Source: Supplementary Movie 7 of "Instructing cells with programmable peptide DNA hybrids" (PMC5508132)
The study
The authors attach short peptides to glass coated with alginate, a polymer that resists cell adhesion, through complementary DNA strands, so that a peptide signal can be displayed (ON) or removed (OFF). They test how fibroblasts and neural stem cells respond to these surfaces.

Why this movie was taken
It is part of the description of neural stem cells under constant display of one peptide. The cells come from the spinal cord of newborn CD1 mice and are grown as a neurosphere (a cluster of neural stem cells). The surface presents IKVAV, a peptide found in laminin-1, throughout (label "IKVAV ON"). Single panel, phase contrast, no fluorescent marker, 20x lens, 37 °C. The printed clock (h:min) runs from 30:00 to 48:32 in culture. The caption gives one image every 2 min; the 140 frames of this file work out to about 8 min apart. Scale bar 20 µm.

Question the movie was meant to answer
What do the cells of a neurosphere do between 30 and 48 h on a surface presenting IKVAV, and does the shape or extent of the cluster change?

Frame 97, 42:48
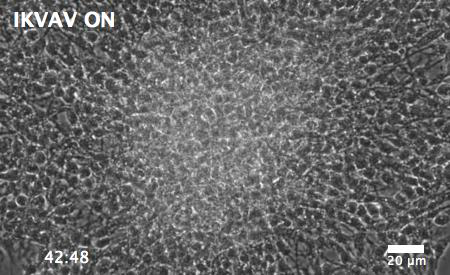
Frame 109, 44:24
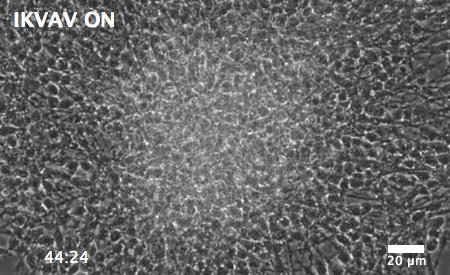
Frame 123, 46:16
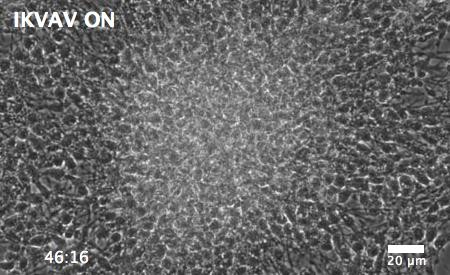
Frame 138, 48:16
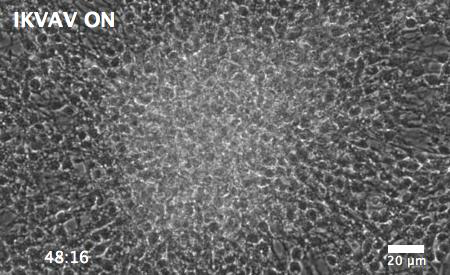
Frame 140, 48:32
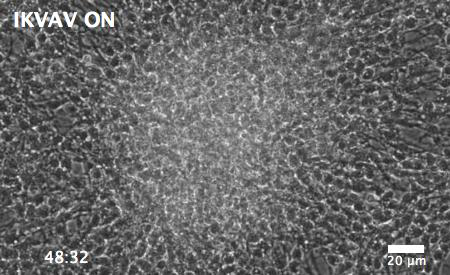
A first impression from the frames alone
A longer-lived layer of aligned processes or very flat cells seems to lie beneath a faster-moving layer of cell bodies. Seen: nearly parallel dark lines stay in place on the elongated-cell side while rounded bodies enter and leave above them (43:36 to 46:56). A patch with roughly parallel, outward-directed lines also recurs in late close-ups on the larger-gap side (about 44:16 to 48:32). Known: radial glia guide migrating neural cells in tissue. Inference: the sheet has sorted into a slow, aligned basal layer and a mobile upper layer, so later cells may be gripping other cells instead of the IKVAV surface. That would change how a later switch of the peptide to OFF should act.

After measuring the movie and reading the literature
Lined windows in a neural cell sheet
In a spreading neural stem cell cluster, two windows of thin parallel lines between cell bodies held their place for two to three hours, but this was not exceptional for the sheet, and the movie cannot show whether the lines form a separate layer underneath.

First, what could not be tested. The finding needs depth and cell identity, and this single-plane, unlabelled movie has neither. It also needs lines to outlast bodies, and lines to return after a body passes; those results are mixed or negative.

A neurosphere on IKVAV spreads into a crowded sheet, and late in the movie one can look between its cell bodies in places. I followed three lined areas, chosen by eye. Two of three held their lines for two to three hours. In the lower right window several thin parallel lines are visible from about 43:20 to 45:36 and stay level in a kymograph. In the upper right window the pattern holds for about 22 frames. In the left area the lines re-orient and outlines change.

In the one window inspected for it frame by frame, bodies sit at the rim; when one enters at frames 119-121 the lines break up and do not stably return. So the stated span to 46:56 fails there. In the upper window the line profile, though not the two-dimensional pattern, returns after frame 130, so return of line positions is not excluded elsewhere.

Do lines live longer? Across the right side, lines (206), bodies (205) and random spots (320) match at 0.43, 0.43 and 0.42 after 64 min, and in the centre bodies outlast lines. The two right windows rank at the 18th and 41st percentiles by profile. In favour of the finding, the upper window and a left box rank between the 77th and 86th percentiles by run length, and left-side lines lead for about half an hour. None exceeds the 90th percentile. A planted static pattern was missed at half the local contrast, so a faint carpet could be there.

The simplest account, inferred, is that bodies part and expose radial processes or flat cells between or beneath them. Similar zones appear by eye in 2 of 5 other movies, Movie 9 and, at poor contrast, laminin.

The paper uses Movie 7 for outward migration and flattening. Its stained figures show GFAP, nestin and Tuj-1 cells but no vertical section. Neurons migrating along a radial glia scaffold in neurosphere outgrowth is already stated for human cells (PMC8915868). What remains new is a small detail: two unlabelled lined windows on IKVAV.

The effect of a later OFF switch is untested here; one lined bundle still attached in Movie 9 fits several readings. A confocal side view with glial and neuronal stains would settle it.

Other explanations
(1) A true basal glia-like carpet with mobile cells above: about 0.28. For: stated for human neurospheres, where neurons migrate along the radial glia scaffold (PMC8915868); GFAP+, nestin+ and Tuj-1+ cells occur in the outgrowth; the persistence results listed as 'for'. Against: no overall difference between lines and bodies on the right, bodies outlast lines in the centre, the lower window's lines do not stably return. Depth untested. (2) One flat cell with stress fibres or folds in each window: about 0.12; the rounded outline of the lower window fits, lines at the upper right extend past one window. (3) Focus jitter, compression or coating scratches: about 0.05 together; sharpness fluctuates, but the same lines recur at one place over many frames and later change or vanish.

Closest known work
PMC8915868 (opened at passages) is the nearest: human neural progenitor neurospheres on PDL-laminin; radial-glia-like cells migrate out, and neurons 'arise and migrate along the scaffold of RG cells'. Same: neurosphere outgrowth and the proposed glial support. Differs: human cells, laminin, stained, followed over days; mouse spinal cord cells on IKVAV here. What is left as new: only that 2 unlabelled lined windows held for 2-3 h on IKVAV, which is a small detail; a layer is not shown. PMC5508132 (source, opened): layering not addressed. Not opened, search summaries only: PMC4024314 (mouse spinal cord cultures with neurosphere-derived astrocytes, astrocyte-axon contacts in time-lapse); PMC8340405 (neurosphere responses to surface chemistry); PMC12540379 (glial network for neuroblast chains in brain).

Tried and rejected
Grid persistence map: the most stable squares lay mostly in and around the deep centre, not in the right-hand lined areas; the left grid square ranked at the 70th-85th percentiles from 4 to 16 frames, in favour of the finding. Automatic line and body detectors: no separation on the right, a short lead for lines on the left, the reverse in the centre. 2D run length: gave 1 frame for the lower window although lines are visible for 17, so it underestimates what the eye sees there. Line profiles: random boxes score as high or higher, and profiles can recover without the 2D pattern returning, so they do not identify individual lines. Planted static pattern: blind below about 70%. Smooth-area fraction: near zero after the gaps close, uninformative.

